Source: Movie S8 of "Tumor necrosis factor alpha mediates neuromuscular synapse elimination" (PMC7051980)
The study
The authors ask what controls the loss of surplus motor axon inputs to a muscle cell during development, and test the cytokine TNFα in mice and in motoneuron–muscle cocultures.

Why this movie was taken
It belongs to the coculture experiments, in which two motoneurons contact the same muscle cell (a "triplet"). Motoneurons from E13.5 rat spinal cord were transfected separately with ChR2-mCherry (red; a light-gated channel that lets blue light activate the neuron) or YFP (green; no light-gated channel), then plated on differentiated primary muscle cells. The caption gives no muscle genotype; presumably wild-type. Blue is a low concentration of labelled α-bungarotoxin, marking acetylcholine receptors on the muscle. The muscle cell has no fluorescent fill. Pulsed blue light (about 470 nm, 2 Hz, 5 ms pulses, 10 pulses per trial, 60 s interval) was applied to the soma of the ChR2 motoneuron, followed by time-lapse imaging. Single panel, three colours merged, 7 frames; methods give one image every 10 min, as maximum projections of Z-stacks (1 µm steps). No clock or scale bar is visible in the first and last frames.

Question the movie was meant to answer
What do the red and green axons that co-innervate the same receptor patch do over time after the ChR2 motoneuron is stimulated with light?

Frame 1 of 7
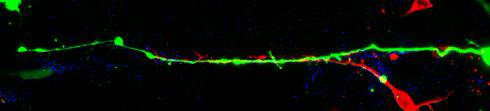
Two motoneurons share one muscle cell here, recreating the double innervation of a newborn muscle fibre. Each axon can release acetylcholine onto receptors in the muscle membrane. In developing muscle, inputs compete until one remains, and relative activity biases the outcome, probably through muscle-derived signals that stabilise or destabilise terminals. Blue light opens ChR2 and depolarises only the mCherry neuron, so the experiment asks whether driving one input changes its own hold on the muscle or that of its undriven YFP neighbour.

At the start of imaging, both inputs are continuous and closely intertwined. The ChR2 neuron sends its axon from a nearby soma to join the YFP axon, and the two run together for a long stretch, where their signals mix. The YFP axon, apparently arising from the cell body at the edge of the field, is thicker there, bears varicosities and short side branches, and continues alone beyond the shared stretch. This distal arm is already a string of rounded swellings on thin threads, about a third as bright as the shared trunk. The swellings could be boutons or early retraction bulbs, so a healthy arm cannot be assumed. The ChR2 axon is thinner, with small side processes. Bungarotoxin marks only sparse receptor spots, partly because it was used at low dose. The muscle itself is unlabelled, and projection overlap cannot prove synaptic contact, so neither axon can yet be called the winner.

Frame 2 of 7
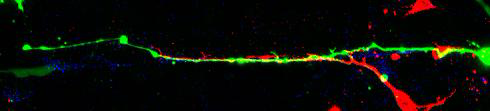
Both inputs still hold their shared territory about ten minutes on, so stimulation has not visibly displaced either one. The YFP axon still runs through the shared stretch to the same swollen endings. Its far end sits slightly nearer its soma, but the spacing of the endings is unchanged and neighbouring spots shift similarly, so this is not retraction.

The change is local: a short YFP side branch midway along the shared stretch has lost most of its projection on one side, while a small sprout stands out near where the axons meet. Such twigs probably turn over as actin-based filopodia extend and collapse, and need not signal competition. The ChR2 axon looks more continuous beside its neighbour, but mCherry also brightens in unrelated cells and debris, so brighter imaging may explain this better than growth. Competitive signals, if triggered, have not yet dismantled an axon; that would require cytoskeletal and membrane loss, often slower than filopodial turnover.

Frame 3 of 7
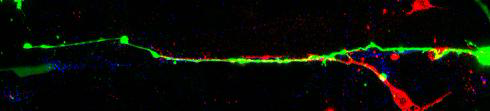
Both motoneurons keep their axons through the shared stretch about twenty minutes in, so the system is still remodelling fine processes rather than eliminating an input. The YFP axon remains continuous to the same swollen endings. Near where the axons meet, the sprout noted earlier has gone and a short projection now stands on the opposite side. This quick exchange supports filopodial turnover, probably driven by local actin assembly and collapse.

The ChR2 axon keeps its path from the soma, but its small side twigs have shrunk and its signal is weaker toward the far end of the shared stretch. That could be early loss of fine contacts. However, mCherry also looks dimmer in the ChR2 soma and an unrelated cell, so imaging may explain part of it. The ChR2 neuron's other neurite has straightened, with its tip slightly nearer the soma, suggesting that its motility is not confined to the shared muscle territory. Neither axon has clearly gained ground.

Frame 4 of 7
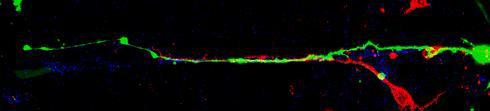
About thirty minutes in, both motoneurons still keep their axons in the shared territory, and only their fine processes are clearly being rebuilt. The YFP axon still reaches the same swollen endings, which hold their places, so the undriven input is not withdrawing. The short YFP projection near where the axons meet has gone within about one imaging interval, as expected of a filopodium that fails to be stabilised, probably for lack of lasting adhesion or microtubule entry.

The YFP threads between the distal swellings have lost nearly half their brightness, but a weakly labelled YFP cell beside them has dimmed even more and the proximal axon is also duller. A general drop in YFP detection therefore explains this at least as well as early failure of the arm. mCherry is dimmer in unrelated cells too, so the fainter ChR2 process along the small loop with the YFP axon and the thinner tip of its other neurite need not be real losses. The ChR2 axon still shows mCherry toward the far end of the shared stretch, dimmed no more than elsewhere, which weakens the earlier hint that it was losing contacts there. The YFP soma sits slightly closer, but so does some nearby debris, so axon shortening cannot be inferred.

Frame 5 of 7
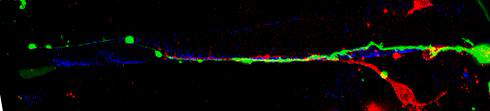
The undriven YFP axon now gives the first selective sign of a failing distal arm, while the driven ChR2 axon keeps its route. About forty minutes in, YFP in the threads linking the terminal swellings has fallen by roughly half or more, and by about two fifths along the far part of the shared stretch, leaving rounder, more isolated beads. The proximal YFP axon and the weakly labelled YFP cell next to the arm have not dimmed, so bleaching or lower detection explains this poorly. An axon can bead like this when its microtubules and membrane supply fail and cytoplasm pools in varicosities. In developing motor axons, microtubule loss by severing is an early step of pruning [PMC12198417], but nothing here labels microtubules. The swellings have not clearly withdrawn, because almost the whole field shifts with them. mCherry persists as a thin line and puncta where YFP is faint, but has not clearly advanced.

Bungarotoxin now shows streaks below the distal YFP arm and beside its proximal axon, probably outlining muscle membrane, while an earlier patch near the ChR2 axon is gone. Receptors would not reorganise this broadly in ten minutes, so a different receptor image or plane is more likely. Near the bend, a small YFP side process has become more distinct and hooked, so the proximal axon still remodels actively.

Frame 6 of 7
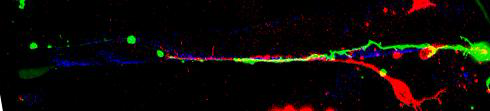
The YFP input is probably losing its distal arm by thinning and breaking up in place, while its proximal axon stays intact. About fifty minutes in, the threads between the terminal swellings have nearly vanished and YFP in the distal shared stretch is reduced to scattered puncta, yet the swellings stay bright and roughly in place. The continuous bright part of the axon still ends at the same point midway along the shared stretch as ten minutes ago. This fits cytoplasm collecting in beads as connecting segments collapse, rather than an intact tip or a cut end travelling back toward the soma. Proximal YFP and the weak YFP cell beside the arm brighten slightly, so bleaching does not explain the further loss, though very thin links may persist below detection. The bungarotoxin picture repeats the previous one almost exactly, grain included, so it is probably a reused snapshot and cannot report on focus or on receptors at this time.

The ChR2 axon still spans the region where YFP has faded, and a fine mCherry spike there may be a new filopodium. Its soma and other mCherry cells brighten too, so the apparent thickening and newly visible neurite fork do not establish growth. The imbalance fits a disadvantage for the undriven input, but without an unstimulated comparison it cannot show that stimulation caused it.

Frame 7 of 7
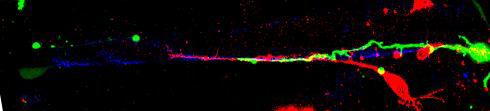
The undriven YFP neuron has now lost another piece of its broken distal arm, while the ChR2 neuron keeps its axon over the same territory. About an hour in, the YFP swelling at the far end of the shared stretch has gone within one interval, along with the scattered YFP puncta there, so nothing YFP-bright remains beyond the point midway along the stretch where the continuous axon already ended. The two more distant swellings remain, joined only by faint specks. Loss of the intermediate piece while the ends persist strengthens the case for breakup in place. The vanished swelling could have been fragmented, detached or engulfed by a neighbouring cell; the frames do not say. The authors call these swellings retraction bulbs. In vivo, such bulbs shed cytoplasm while the branch appears to retract [PMC3383738], but here the connection fails before the bulbs travel far.

The surviving swellings have drawn toward the YFP soma by roughly half a swelling width, but the distal ChR2 axon and its tip shift the same way while proximal landmarks hardly move. Shared tension or muscle movement is therefore likelier than YFP withdrawal alone. The YFP neuron itself is not dying: its proximal axon has put out a stout new side branch in about ten minutes. The ChR2 axon holds the vacated stretch and its tip has not advanced. The result looks like selective loss of one input rather than takeover by growth, consistent with stimulation favouring the driven input, though one unpaired movie cannot establish cause or TNFα's role.

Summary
Two motoneurons share territory on one unlabelled muscle cell, and blue light can drive only the ChR2 neuron. In developing muscle, relative activity biases which input persists, probably through muscle-derived stabilising and destabilising signals. The YFP arm is a string of swellings on thin threads from the first frame, so it may already have been weak. For about the first 30 minutes (frames 1–4), both axons kept their routes while fine side processes appeared and shrank within one or two intervals, as expected of filopodia; YFP also dimmed across the field at frame 4. From about 40 minutes, the undriven YFP axon faded selectively in its distal part and its varicosities became isolated beads. By about 50 minutes, the links between its distal swellings were nearly gone. By about 60 minutes, one swelling had disappeared, leaving two stranded beyond a bright axon that had ended near the same midway point since about 40 minutes. This fits breakup in place, probably through cytoskeletal failure, rather than withdrawal of an intact tip. The surviving swellings and the distal ChR2 axon drew slightly toward the somas together late on, so that movement is not specific to the loser. The YFP soma and proximal axon survived and kept remodelling. The ChR2 axon held the shared stretch without its tip advancing.

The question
The undriven YFP axon loses its distal arm, while the stimulated ChR2 axon persists along the shared stretch. Frames 1–4 show both inputs maintained, frame 5 gives the first selective weakening, and frames 6 and 7 show the loss most clearly. Between frames 4 and 7 the distal threads lose about three quarters of their YFP signal or more, while the proximal axon and a weakly labelled YFP cell beside the arm do not dim. Bleaching alone therefore explains it poorly.

The movie answers the descriptive question partly. The change in the axons is clear, but loss at a defined shared receptor patch is not, because bungarotoxin labelling is sparse, cannot show synaptic contact in projection, and appears to be the same picture in frames 5–7. The authors call the YFP swellings retraction bulbs, but their long-range retraction is not seen here. In the companion movie with TNFα-deficient muscle (Movie S9), a YFP axon stays continuous for all seven frames, which fits a role for muscle TNFα but is one different field. Without an unstimulated comparison, this movie cannot show that stimulation caused the loss.

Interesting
1. The YFP axon also breaks down beyond the visible end of the ChR2 axon. Direct contact between axons therefore may not be needed at every site of loss; an upstream break, a diffusible signal or general distal degeneration could be responsible. The location is fairly certain, the mechanism is not. Faster imaging with microtubule and membrane labels, with and without stimulation, would show where failure begins.

2. The proximal YFP axon makes side processes, including a stout one by frame 7, while its distal arm disappears. The neuron may redirect membrane and cytoskeleton to surviving branches. Confidence is moderate for sprouting, low for redirection. Tracking labelled vesicles, or cutting the distal arm with a laser, could test it.

3. The ChR2 axon does not advance as YFP disappears. In mouse muscle, axons take over sites after another axon has left, rather than pushing it off [PMC3383738], so loss without immediate growth would fit that order. Confidence is moderate that the tip did not advance, low that takeover would follow. Imaging for several more hours, with receptors re-imaged at every time point, could test it.

